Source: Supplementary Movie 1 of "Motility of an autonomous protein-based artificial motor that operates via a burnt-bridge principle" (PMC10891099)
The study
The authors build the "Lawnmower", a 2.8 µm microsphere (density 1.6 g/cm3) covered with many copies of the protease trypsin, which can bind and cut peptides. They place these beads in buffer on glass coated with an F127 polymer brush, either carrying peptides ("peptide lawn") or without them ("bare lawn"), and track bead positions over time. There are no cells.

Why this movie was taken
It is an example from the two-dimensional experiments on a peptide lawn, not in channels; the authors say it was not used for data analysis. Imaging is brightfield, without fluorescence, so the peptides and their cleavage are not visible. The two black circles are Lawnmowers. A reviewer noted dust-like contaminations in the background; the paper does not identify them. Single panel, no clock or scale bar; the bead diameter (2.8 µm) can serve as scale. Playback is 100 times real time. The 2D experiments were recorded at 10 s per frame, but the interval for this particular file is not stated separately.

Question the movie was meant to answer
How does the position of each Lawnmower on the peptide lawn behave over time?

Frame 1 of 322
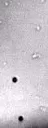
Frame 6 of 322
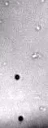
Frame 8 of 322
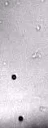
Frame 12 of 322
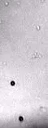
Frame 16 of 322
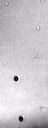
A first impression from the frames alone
The bead goes far along one axis but stays in a narrow strip across it. In the sampled frames the bead gains about 37 µm away from its partner, yet its sideways position stays within a band about 8 µm wide and swings back repeatedly (out by frame 51, back by 123, farthest the other way near 193, back by 202, again by 276). Its usual 0.8 µm steps, turned at random, should spread it by roughly 10 µm or more on each axis and cover a wider sideways range. So the puzzle is the missing sideways spread as well as the outward gain. A burnt-bridge motor on a uniform lawn has no reason to prefer a fixed axis. A surface groove or seam, a band of different peptide or brush density, or drift along one axis combined with sideways restraint could do it. Flow alone explains the gain but not the narrow band. The notes treat net gain only and do not explain this anisotropy.

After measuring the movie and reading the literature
Bead's narrow path may be chance
One protein-cutting bead moved far in one direction while staying in a narrow band, but the band is at most borderline narrower than its own steps would give by chance, and the picture is probably stretched along the direction of travel.

The first reader saw a trypsin-coated bead travel far from its stuck partner within a narrow strip and asked what held it in sideways. Tracking the one mobile bead confirms the picture, but sideways restraint is not established.

The evidence against my reading comes first. Measured strictly along the image's horizontal axis, the 15.6 px band is narrow when step signs are random or steps are resampled (p=0.03-0.06) and when steps turn at random (p=0.01-0.03). Frames 1-76 are narrow across an axis tilted 24 degrees (p=0.005-0.03). The decisive comparison, other beads on the same 2D lawn or an image of the surface, cannot be made: no other open movie shows a 2D lawn.

On the other side, that horizontal axis was chosen after seeing the track. Measured across the track's own long axis, width is within what the bead's own steps give (p=0.09-0.16), as is elongation once the net gain is kept (p=0.09-0.23). The reader's proposed shuffle gives p=0.08 to 0.12. A pull toward a centre line is not significant (p=0.12-0.17). A strip of 12 px or less would be caught in at least 96% of simulations, one of 16 px in only 28%, so weak guidance remains possible. Beads in visible channels show what strong guidance looks like: the one Movie 3 track has an elongation ratio of 20.

Both beads look taller than wide, the mobile one by 10-14% and the held one by 8-17%. A sphere should look round, so the video is probably stretched vertically, although shading adds to the held bead's value. Bead-based scaling makes the band about 9.6 µm, near the spread the reader expected. Larger vertical than horizontal steps are significant raw, but not after correction with the big jumps removed.

What stands is the outward gain (t about 2.9). It belongs to larger steps: 35 of 46 steps above 2.1 px go upward, while 208 smaller steps have no direction. The paper's directional bursts between more isotropic local motion would look like this; so would flow acting when the bead is loosely held. The authors report about 0.2 nm/s drift in 2D, but Movie 1 was not among the analysed data. Cause is untested.

The paper already plots long thin tracks in several directions (Supplementary Fig. 2), compact ones on bare lawn (Supplementary Fig. 3) and 59 early tracks without a shared axis by eye (Supplementary Fig. 5). In the nearest other paper opened, filamentous influenza C virus moves straight because of its shape, which a sphere lacks. No groove is needed to explain this single track, though a weak one is not ruled out.

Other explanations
1. Weak groove, seam or peptide band, about 0.12. For: the borderline narrow-side p values above; near-vertical axis. Against: no significant restoring force; occupied x positions shift along the track (7-16 px in frames 181-200, 16-23 px in frames 41-60); no line visible in supplied frames; a strip of 12 px or less is already excluded by the 15.6 px range. Movie 3's channel bead gives ratio 20 (p below 1/300). Untested: surface structure.
2. Flow along y in loosely held moments: about 0.3 as cause of the gain only (overlaps the best explanation). For: large steps mostly upward; 0.21 px/frame is about 12 nm/s if frames are 10 s apart, close to the 0.01 µm/s flow reported in the channel chips. Against: small steps unbiased; authors state 0.2 nm/s drift in 2D; Supplementary Fig. 5 is isotropic by eye. One bead cannot decide.
3. Burnt-bridge persistence: equally able to give the gain without a fixed axis; peptide cleavage is not visible.
4. Selection: a 48 x 128 crop and an example chosen to show motility favour an elongated track; not measurable.

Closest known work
PMC10891099 (opened, source): same beads and lawn type; elongated saltatory tracks in several directions are plotted. Differs only in lacking a per-axis test of one track. Left as new: nothing established beyond that test on one bead.
PMC5752937 (opened in passages): filamentous influenza C virus moves straight while spherical virus wanders; receptor-destroying motility is shared, but particle shape sets the axis there, and this bead is a sphere.
PMC9228586 (not opened, abstract): model of burnt-bridge hub efficiency; no track-shape result seen.
PMC5366856 (not opened, abstract): influenza A motility on receptor-coated glass; related system.

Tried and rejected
Sideways confinement: not established; range tests are mixed (p=0.01-0.16), fit not significant. Step-size anisotropy: significant raw, not after stretch correction. Stage drift and duplicate frames: excluded. Frames 1-76 alone: no excess along y (p=0.43) but narrow across a tilted axis (p=0.005-0.03), which does not match one vertical strip. Tracking of Movies 2 and 5 failed on memory and was redone; tracks may mix channel, wall and free beads, and Movie 5's channels are bare. Movie 4 gave no long track.

